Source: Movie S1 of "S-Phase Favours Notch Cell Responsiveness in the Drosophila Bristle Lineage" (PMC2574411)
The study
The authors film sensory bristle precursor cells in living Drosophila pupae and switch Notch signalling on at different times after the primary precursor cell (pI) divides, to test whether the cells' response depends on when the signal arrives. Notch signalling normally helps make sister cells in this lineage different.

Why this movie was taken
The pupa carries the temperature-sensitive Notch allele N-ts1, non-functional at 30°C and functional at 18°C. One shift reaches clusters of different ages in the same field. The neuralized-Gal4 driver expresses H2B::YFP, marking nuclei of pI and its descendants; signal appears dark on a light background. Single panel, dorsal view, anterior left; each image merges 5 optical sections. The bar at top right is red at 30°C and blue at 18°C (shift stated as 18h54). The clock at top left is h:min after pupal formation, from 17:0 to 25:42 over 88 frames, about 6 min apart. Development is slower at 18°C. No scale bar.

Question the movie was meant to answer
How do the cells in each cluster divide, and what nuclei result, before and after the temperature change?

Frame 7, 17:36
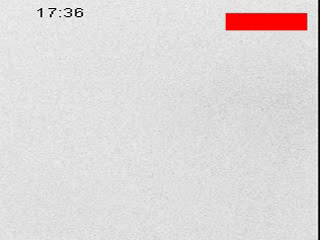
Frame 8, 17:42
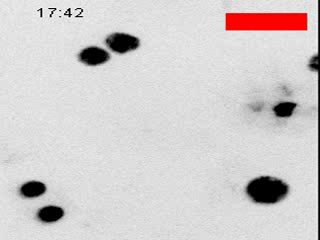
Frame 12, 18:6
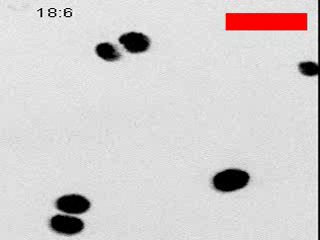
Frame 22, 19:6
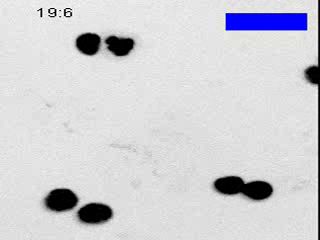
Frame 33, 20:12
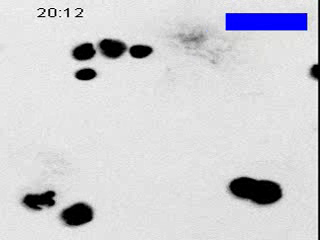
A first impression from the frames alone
The posterior sister divides in the plane like a pIIa, yet seems to give pIIb-type daughters. Seen: by 19:24 this cell's two chromatin masses lie far apart, mostly along the anterior-posterior axis, with H2B::YFP haze between them. By eye the projected gap is close to that of the youngest pI division (18:42) and the youngest pIIa-like division (23:0). It is about twice that of its anterior sister's division (19:42) or the middle cluster's pIIb-like division (20:24). The nuclei draw together by 19:42, one larger and one smaller, and two larger nuclei of this cluster later divide (22:42, about 23:6). Known: pIIb normally divides along the apical-basal axis, which should give little lateral separation, while pIIa divides in the plane. Inference: this cell may have mixed identity, with late Notch or inherited polarity setting a planar spindle while daughter size and later division stay pIIb-like. The earlier notes counted the division as simply pIIb-type. A tilted spindle, or a small daughter moving sideways right after anaphase, would be the ordinary explanation.

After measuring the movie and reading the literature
Wide posterior division needs no mixed identity
One Notch-deprived bristle precursor cell sends its two daughter nuclei far apart when it divides, but one of four other inner-type (pIIb) divisions measured came within about a tenth of that distance and the cell's later behaviour was ordinary pIIb, so the film does not support a cell of mixed identity.

What would decide this, spindle tilt, cannot be measured: the film is a flat merge of five sections, and no pairs kept without Notch throughout were filmed.

In a bristle lineage the first precursor (pI) divides into pIIb, which makes a small glial cell and then the inner cells, and pIIa, which makes the outer cells. Without Notch both daughters become pIIb. pIIb is known to divide roughly into the tissue, pIIa within its plane. The first reader saw the posterior daughter of the oldest cluster divide widely just after Notch was restored, and proposed a mixed identity.

The wide division is real, in one cell. Its chromatin masses are 23.8 px apart at 19:18, 45.2 px at 19:24, then 32, 27 and 22 px, whatever the threshold. It resembles the youngest pI (54 px) and pIIa (51 px) divisions. Its daughters are unequal and both larger nuclei of the cluster divide again.

The contrast with the middle cluster was a matter of timing. The reader used 20:24, early anaphase (20 px); one frame later that cell reaches 41 px, then recoils to 27 px. This rests on a watershed split and on an unstained cell. The faint haze is equally strong there. In Movie S2, a pIIb in a normal organ keeps its daughters 32-36 px apart for five frames, at most 0.62 of its pI gap.

Counts cut both ways. Of four other pIIb-type divisions measured, one comes within 10% of the candidate. The anterior sister peaks at 27 px, the youngest reaches at least 30.5 px, and S2 is relatively narrower. The candidate is the widest of four in Movie S1. So a wide pIIb division is possible, but this one is at the upper end.

Late Notch is an unlikely cause. The temperature changed at 18:54 and the cell was in prometaphase by 19:06. The authors report inner cells only, no Su(H), and a posterior cell that 'behaved as a pIIb cell'. Fig 2B frame 4 brackets this exact division without comment on its axis.

A weak lead survives. In Fig S3, another late-shifted pupa, the posterior daughter again divides first and wide (by eye) and the anterior one close together, although that still may be early anaphase. Two of two clusters fit birth position flattening the spindle without changing fate, which is too few to separate from chance. Original z-stacks, or pairs kept at 30 C, would decide it.

Verdict: observation partly confirmed, mixed identity not supported, low interest.

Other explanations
(a) Posterior birth position or inherited polarity gives a flatter pIIb spindle without a Notch response: about 15%. FOR: in 2 of 2 published N-ts1 late-shift clusters (Movie S1 upper, Fig S3 lower) the posterior sister divides first and wide, the anterior one later and narrow. AGAINST: n=2; Fig S3 is stills only, and its anterior division looks like early anaphase, so it is not phase-matched; the anterior-born middle pIIb reaches 41 px. Untested: spindle angle, pairs kept at 30C.
(b) Late Notch gives mixed pIIa/pIIb identity: about 3%. FOR: only the wide, AP-aligned gap. AGAINST: about 12 min of restored Notch before prometaphase; Fig 2C bars for shifts 90-120 min after pI division (5 and 8 clusters) are near zero; no Su(H)+ cell reported; daughters unequal and the larger divides again.
(c) Drift, splicing or threshold artefact: about 1%. Gap lies within one frame, changes smoothly over frames 24-28, is threshold-independent, and is in the published 19h24 panel.
(d) Small daughter moving sideways after anaphase: not favoured, since the gap shrinks after the peak; within the best explanation.

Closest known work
Nearest: PMC2574411 (opened; source): the same division, bracketed and called pIIb-like. Left as new: only the measured gap and the posterior-wide/anterior-narrow difference, which are unexplained and n=2.
PMC2409322 (opened): live abdominal bristles; PIIb gives a larger PIIIb and a small 'fifth' cell that migrates away posteriorly in the anterior zone; PIIb divisions differ between zones while SOP and PIIa divisions are most probably the same. Same: unequal pIIb daughters seen apart from above, geometry varying with place. Differs: abdomen, normal Notch.
PMC2715135 (opened; later paper on the same lineage): normal order and nuclear-size criteria; no pIIb axis in passages read.
PMC12084343 (opened): pI spindle averages 6.8 deg A-B tilt; pI only.
PMC2637423 (opened): PCP orients pI; not pIIb in passages read.
PMC3785970, PMC11240559, PMC11925400 (opened, keyword passages): nothing on Drosophila pIIb spindle orientation.
That pIIb divides near the apical-basal axis is established knowledge here; the primary papers were not opened. Eight searches found no paper on division axis in transformed posterior pIIb-like cells.

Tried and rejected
Haze as a pIIa sign: equal in the middle pIIb, rejected. Threshold dependence: none for the candidate and the pIIb controls; the pI value at frame 17 drops to 44.2 and 39.8 px at thresholds 140 and 170 because haze is included. Drift and duplicates: none. The youngest pIIb's first watershed values (39.9/47.5 px) merged its daughter with the sister nucleus; replaced by a three-seed split (18.4/30.5 px), a lower bound. The oldest cluster's own pI (42.4 px, frame 1; candidate would be 1.07 of it) may be past its peak, so was not the yardstick. The middle cluster's pI anaphase falls in the blank frames 4-7. Not run, no data: spindle tilt; pairs kept at 30C throughout.

